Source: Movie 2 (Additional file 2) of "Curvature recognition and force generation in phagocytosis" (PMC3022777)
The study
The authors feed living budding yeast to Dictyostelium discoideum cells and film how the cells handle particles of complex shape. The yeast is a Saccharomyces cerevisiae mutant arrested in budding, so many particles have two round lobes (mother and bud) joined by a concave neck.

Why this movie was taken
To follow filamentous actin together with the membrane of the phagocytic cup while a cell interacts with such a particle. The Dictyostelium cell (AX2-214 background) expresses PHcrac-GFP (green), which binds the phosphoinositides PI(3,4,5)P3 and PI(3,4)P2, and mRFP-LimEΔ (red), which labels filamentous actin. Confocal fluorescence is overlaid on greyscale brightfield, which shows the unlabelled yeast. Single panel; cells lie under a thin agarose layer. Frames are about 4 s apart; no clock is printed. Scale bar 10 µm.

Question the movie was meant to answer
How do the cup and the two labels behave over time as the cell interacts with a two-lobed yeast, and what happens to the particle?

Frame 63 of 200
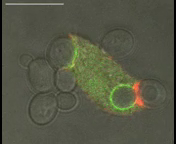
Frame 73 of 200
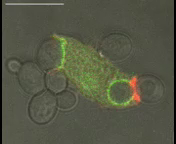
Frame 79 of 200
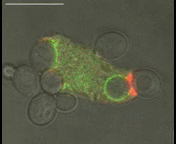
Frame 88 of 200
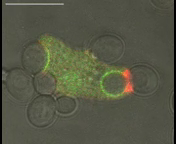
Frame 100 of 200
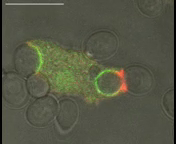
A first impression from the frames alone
The actin collar holds for about six minutes, then compacts and disappears within about a minute. Seen: after the second cup collapses, LimEΔ condenses into two wedges and a joining band. It persists from about frame 57 to 148 with only slight narrowing and no strong local PHcrac. By frame 152 it is a short straight block, by 154 it is smaller, and by 160 it is gone. A long, nearly static hold followed by abrupt closure looks more like a switch or a mechanical threshold than steady purse-string constriction. Established: phagocytic cups usually close within a minute or so, and rim actin is usually coupled to PIP3. Inference: the collar is a distinct, self-maintaining actin state, released when the neck yields or when a competing load disappears.

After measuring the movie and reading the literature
Actin collar lets go once yeast neck breaks
An amoeba clamps a thick collar of actin around the waist of a budded yeast for about six minutes, and when the two halves come apart the collar shrinks and vanishes in about half a minute, as the source paper's own figure already shows.

What cannot be tested here comes first: there are no z-stacks, forces or inhibitors, and this movie holds one severing. Cause and mechanism are therefore inferred.

The cell swallows one lobe of a budded yeast, partly covers the second, pulls back, and packs filamentous actin around the concave neck. In the confocal plane this collar looks like two wedges joined by a band. The first reader's timing is right. For about six minutes (frames 57 to 146-148) the collar stays 3.2-3.9 um long; it then compacts to 2.2 um by 153-154 and is gone by 156. A straight line fits worse than a fit with a late break. Bleaching, threshold and duplicated frames do not explain it.

Several measurements speak against a simple static hold. Signal dips by a quarter around frames 100-120, perhaps from tilt, as the dip goes with faster movement. The gap between the wedges fills from about frame 108, some two minutes before the end, and a three-segment fit beats two. The neck may be thinning throughout.

The ending is clearer. The outer lobe barely moves per frame until 146, jumps 5.3 px at frame 152, and is still from 154. At 152 the collar keeps 86% of its actin; it is gone by 156. In Movie 1's severing the lobes step apart at frame 231 with collar signal at its maximum, and the actin is lost at 234-235. Separation thus precedes most actin loss in 2 of 2 severings that could be ordered, though the first shortening and first drift coincide here. Compaction before loss appears in 3 of 3 severings measured, including a myosin-II-null cell, and not in Movie 3, where the cup advances instead. The six-minute duration repeats in 0 of 2 other severings.

The 'self-maintaining state' is poorly supported. PHcrac is low at the collar, as the authors report, but their FRAP shows actin there replaced in about 25 s. I favour parting of the yeast neck followed by disassembly at normal turnover; the trigger is untested.

The source paper already has this. Fig. 2a is the same event, with actin at the neck from 154 to 520 s; its 544 s panel shows the lobe displaced with the actin block still present. Fig. 6a pictures a similar order in another cell. Fig. 5c shows severing without a comparably bright collar, so the collar is not seen in every severing. Macrophage 'popping' is a related abrupt end. What is left is a measured trace and the early gap filling: modest.

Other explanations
(a) Internal switch first, neck parts second: ~15%. For: in releases (text) and Movie 3 the collar disassembles with no severing, and shortening and drift start together. Against: lobe free at 86% of actin here, and at maximum signal in Movie 1. (b) Tilt or focus: ~7% for the final collapse, about 50% for the dip at 100-120, which goes with faster movement (r = -0.41). Against for the collapse: real lobe separation, and the same compaction in Movies 1 and 11. (c) Slow purse-string thinning hidden by a nearly constant outer length: ~30% as a contributor, compatible with the best explanation; supported by gap filling from about frame 108. (d) Self-maintaining or locked actin state distinct from cup actin: ~5%; FRAP turnover and reversible loss in Movie 3 argue against. (e) PIP3-driven collar: not supported in this plane or in Fig. 6a,b.

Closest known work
Nearest: PMC3022777, the source paper (opened): same event, same hold, same abrupt end, order visible in Fig. 2a; what is left is only the measured trace and the early gap filling. PMC8585483 (opened, passages): macrophages squeeze soft targets into dumbbells with much F-actin, then sudden release or engulfment by 'popping', judged mechanical; target not severed, and myosin-II takes part. PMC7773586 (opened, passages): yeast cytokinetic ring constricts slowly then about 9-fold faster; an analogy only. PMC2851664 and PMC7614961 (search abstracts only): treadmilling actin waves and macropinocytic closure in Dictyostelium. PMC3187904, the authors' commentary 'Actin switches in phagocytosis', could not be opened and may cover this.

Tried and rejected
Repeated or spliced frames: none in the event. Bleaching, threshold and saturation: rejected. Circle fit to the outer lobe jumped between brightfield rims and was dropped for registration, whose per-step error is high (0.5-0.95); only the large steps against a 0.3 px baseline and the later stillness are used. Movie 1 release tracking drifted after frame 50 and was dropped. Movie 1 inner-lobe match falls to 0.3-0.5 after frame 236 and is not used there. 'Static hold' rejected as a full description (dip, gap filling, three-segment fit). 'Six minutes' rejected as typical (0 of 2 other severings). 'Self-maintaining state' rejected on the paper's FRAP.

